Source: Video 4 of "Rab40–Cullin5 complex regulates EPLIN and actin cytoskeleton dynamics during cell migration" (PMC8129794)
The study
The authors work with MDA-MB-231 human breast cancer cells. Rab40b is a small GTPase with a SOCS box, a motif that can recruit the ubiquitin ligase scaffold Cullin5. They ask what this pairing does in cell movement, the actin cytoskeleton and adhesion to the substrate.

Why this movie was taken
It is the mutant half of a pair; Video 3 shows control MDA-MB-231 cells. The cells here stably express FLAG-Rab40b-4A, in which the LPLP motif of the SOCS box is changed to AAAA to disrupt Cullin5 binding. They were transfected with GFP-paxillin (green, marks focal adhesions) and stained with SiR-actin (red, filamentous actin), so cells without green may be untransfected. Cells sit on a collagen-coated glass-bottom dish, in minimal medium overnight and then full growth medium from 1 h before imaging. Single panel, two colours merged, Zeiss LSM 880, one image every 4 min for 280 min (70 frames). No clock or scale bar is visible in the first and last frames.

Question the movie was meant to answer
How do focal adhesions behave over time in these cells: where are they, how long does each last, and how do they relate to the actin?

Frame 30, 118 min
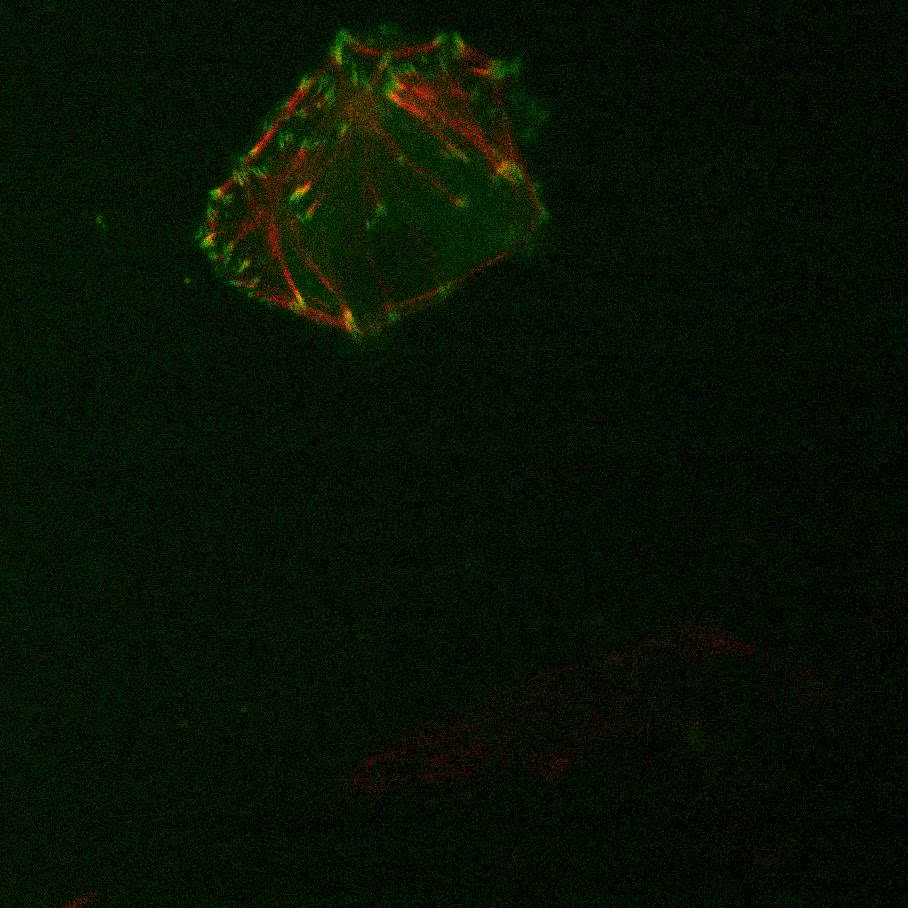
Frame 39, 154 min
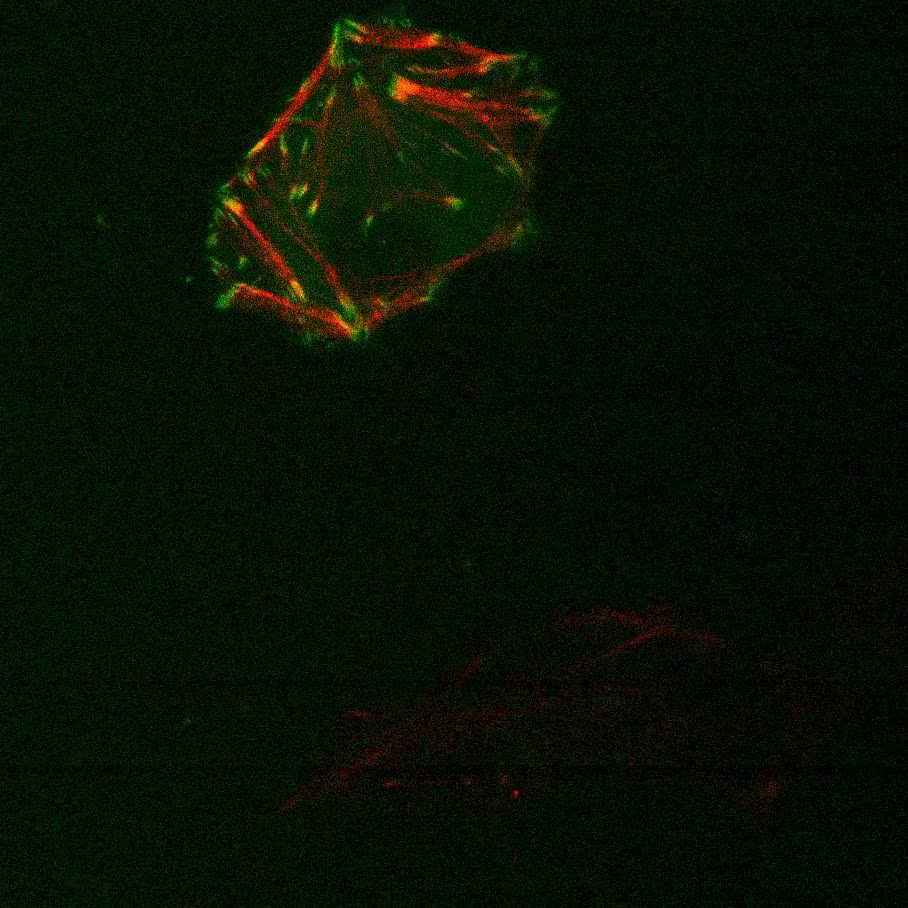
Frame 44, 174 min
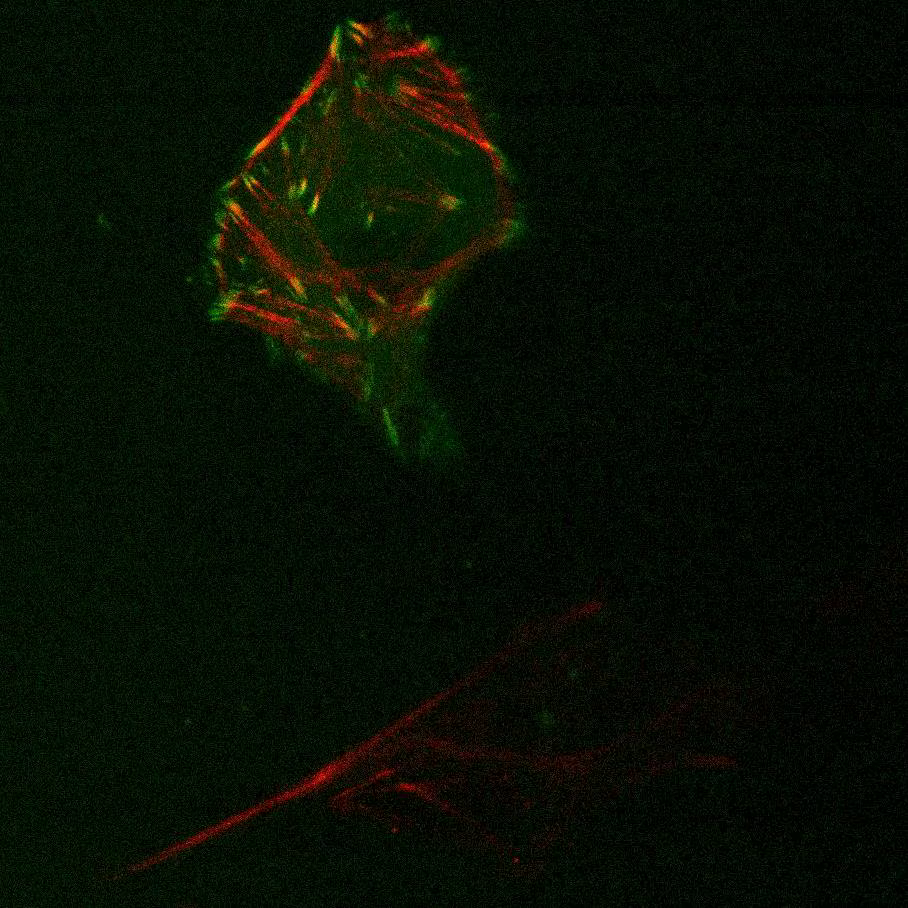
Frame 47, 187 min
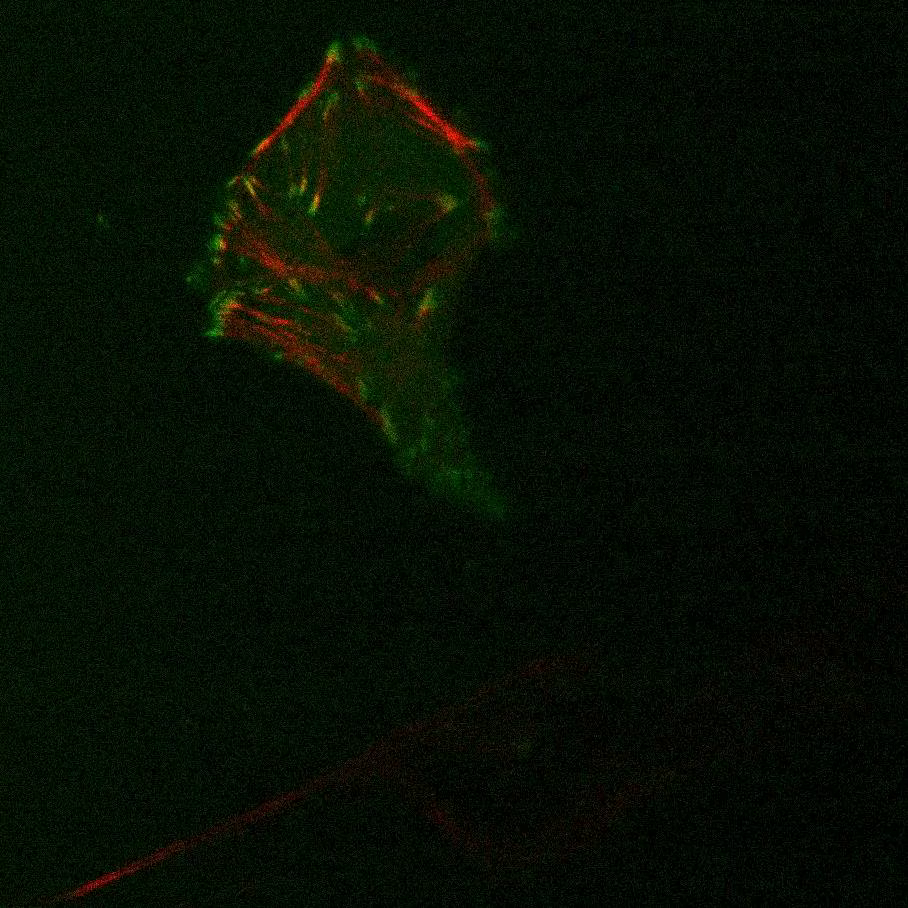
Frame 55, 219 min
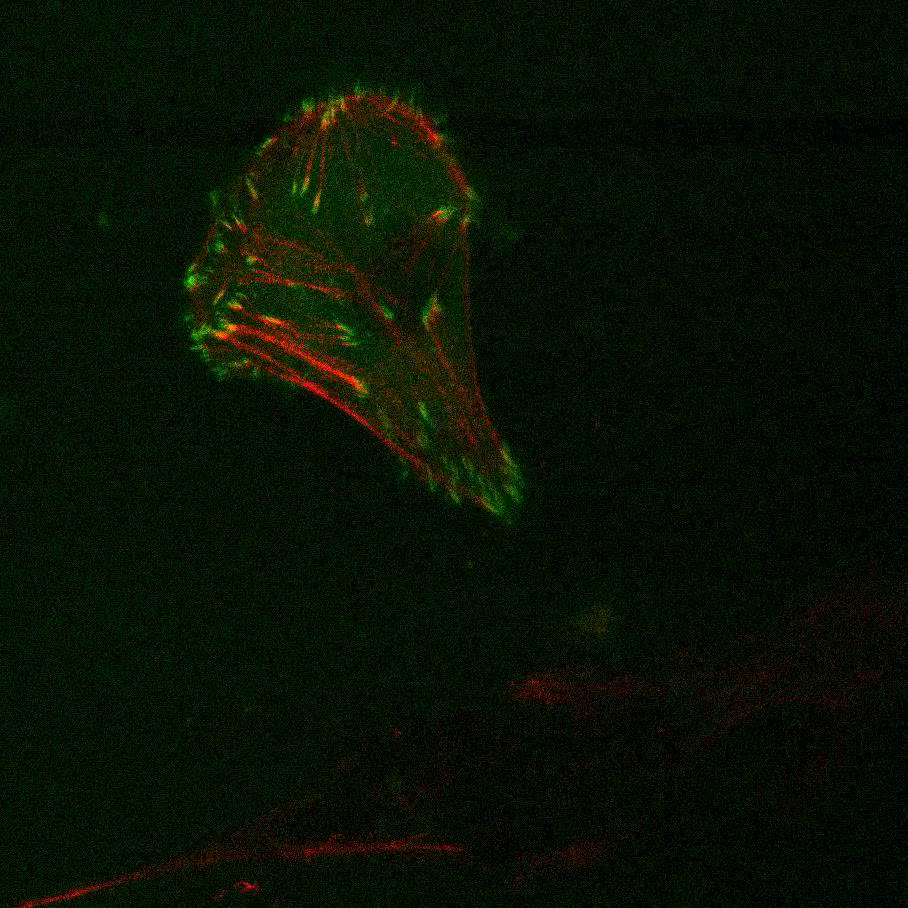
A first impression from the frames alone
One long-lived plaque swings its stress fibre, and probably its own long axis, through more than a right angle without letting go. Frames: from 101 to 142 min the fibre ending on this plaque runs toward the old front. At 150-191 min it runs sideways to a second inner plaque. At 199-231 min it points obliquely toward the arm, and by 239-264 min along the arm. The paxillin creeps only slightly and seems to elongate along the new direction by about 239 min. The notes record loss and recovery of actin here but not this rotation. Known: adhesions usually elongate along their load, and turning cells often replace adhesions. Inference: the plaque may act as a swivel, exchanging actin-binding partners while its integrin footing stays, so the cell reorients tension without rebuilding the anchor. It may matter for the mutant if disassembly is slow.

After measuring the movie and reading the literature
A sliding adhesion changes its actin cables
In one turning breast cancer cell, one of five inner attachment points examined had its actin cable re-aimed by about 120 degrees, and it did so by swapping cables, dividing into two lobes and sliding by about two of its own lengths, rather than by pivoting on a fixed foot.

This is one plaque: of five inner adhesions examined in one cell, only this one showed its actin bundle turning more than a right angle, and two of the others could not be scored. Force, integrin footing and molecular turnover cannot be tested here, and the control has too few long-lived inner adhesions to test a mutant effect.

The turning is real. The bundle leaving the plaque points up-left at frame 26 (160 deg), steepens to 134 by frame 35, lies sideways at 160-174 in frames 37-42, points down-left at 206-214 by frames 50-56 and nearly down at 256 by frame 62. Late on, the plaque's own axis turns from about 9 to 51 deg between frames 57 and 60 and the plaque elongates to an aspect ratio of 3.3. Actin leaking into green does not explain this, as the bare bundle then shows almost none. Earlier, though, the axis hardly moved while the bundle swung, and its later shortfall is unsteady (7-32 deg), so a true lag is not shown.

Two parts of the first reading fail. It is not one bundle swinging: two ridges coexist at frames 35-36, and between frames 45 and 48 the sideways bundle fades as a downward one strengthens. At frames 49-52 paxillin is clearly two lobes, and the upper fades; at frames 49-50 each lies in line with its own bundle. Before frame 49 two lobes cannot be told from one irregular plaque, and a focus jump falls between frames 48 and 49, so when it divided is unknown. Only frames 56-62 look like a continuous swing.

Nor does the foot stay. After correction for stage drift, the plaque travels about 35 px against a length of 11-22 px, and footprints 24-36 min apart may overlap by 7-15%; during the last swing about half is kept. The lineage is continuous between frames, but 4-min sampling could hide replacement by a neighbour.

The best account is a sliding adhesion that remodels along whichever bundle it holds. Exchange of bundles is seen; tension as cause is inference.

The source paper uses this movie for life span; none of the seven figures opened shows adhesion turning. Tojkander et al. imaged adhesions turning to align with their bundle, and sliding by treadmilling has been modelled. What is left as new, after a limited search, is the sequence of exchanges on one plaque, seen once.

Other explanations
(1) Literal swivel on a fixed footing for the whole sequence, about 7%: contradicted by the 35 px displacement and overlaps of 0.07-0.15. It stays possible for f57-66, where half the footprint is kept while the fibre swings about 35 deg. 
(2) Serial replacement by a new plaque beside the old, about 15%: favoured at f46-52 (overlap 0.07) and by two lobes at f49-52; against it, consecutive overlap never falls below 0.66, although 4-min frames could link two neighbours. 
(3) Artefact, under 3%: drift is small and opposite in x; bare-fibre green is near zero at f59-63. A steady-angle control, the plaque at (316,212), looked constant by eye but could not be confirmed by the ridge finder. 
(4) Effect specific to Rab40b-4A: cannot be judged.

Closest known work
PMC4714978 (Tojkander 2015, opened) is nearest: live GFP-paxillin and mCherry-actin in U2OS; distal adhesions linked to arc ends 'turned and aligned along the direction of arc' and enlarged. Same: the adhesion axis turns toward its bundle. Differs: alignment during arc fusion, with no report in the passages read of successive fibre exchanges on one sliding inner plaque. Left as new: that sequence, seen once. 
PMC12642665 (2025 preprint, opened): model in which adhesion sliding is treadmilling, not movement of an intact object; no turning in the passages read. 
PMC3136503 (opened): paxillin tracking that handles splitting and merging as routine events. 
PMC5725580 (abstract only): integrin LFA-1 orientation set by actin flow; molecular, not plaque, orientation. 
PMC8007706 (abstract only): inward-sliding adhesions with integrin beta3 mutation. 
A paper on longitudinal splitting of adhesions, recalled from memory, was searched for and not found.

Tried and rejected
Automated axis tracking of all adhesions gave median 'rotation' 36 deg in Video 4 (37 of 106 above 45 deg); viewed sites included debris, crowded clusters and merging adhesions, so the counts are not used. Fixed-pivot reading tested with stage-corrected footprints and rejected for the full interval. Ridge finding without an angle limit on five plaques failed on two and jumps to edge bundles on the target at f48 and f56. One- v two-Gaussian test is decisive only at f49-52. Lower-fibre fits before f49 have residuals of 2-5 px; fibre-to-lobe matching rests on f49-50 only. An earlier statement that the axis stays 20-30 deg short of the fibre was wrong; the gap is 7-32 deg.

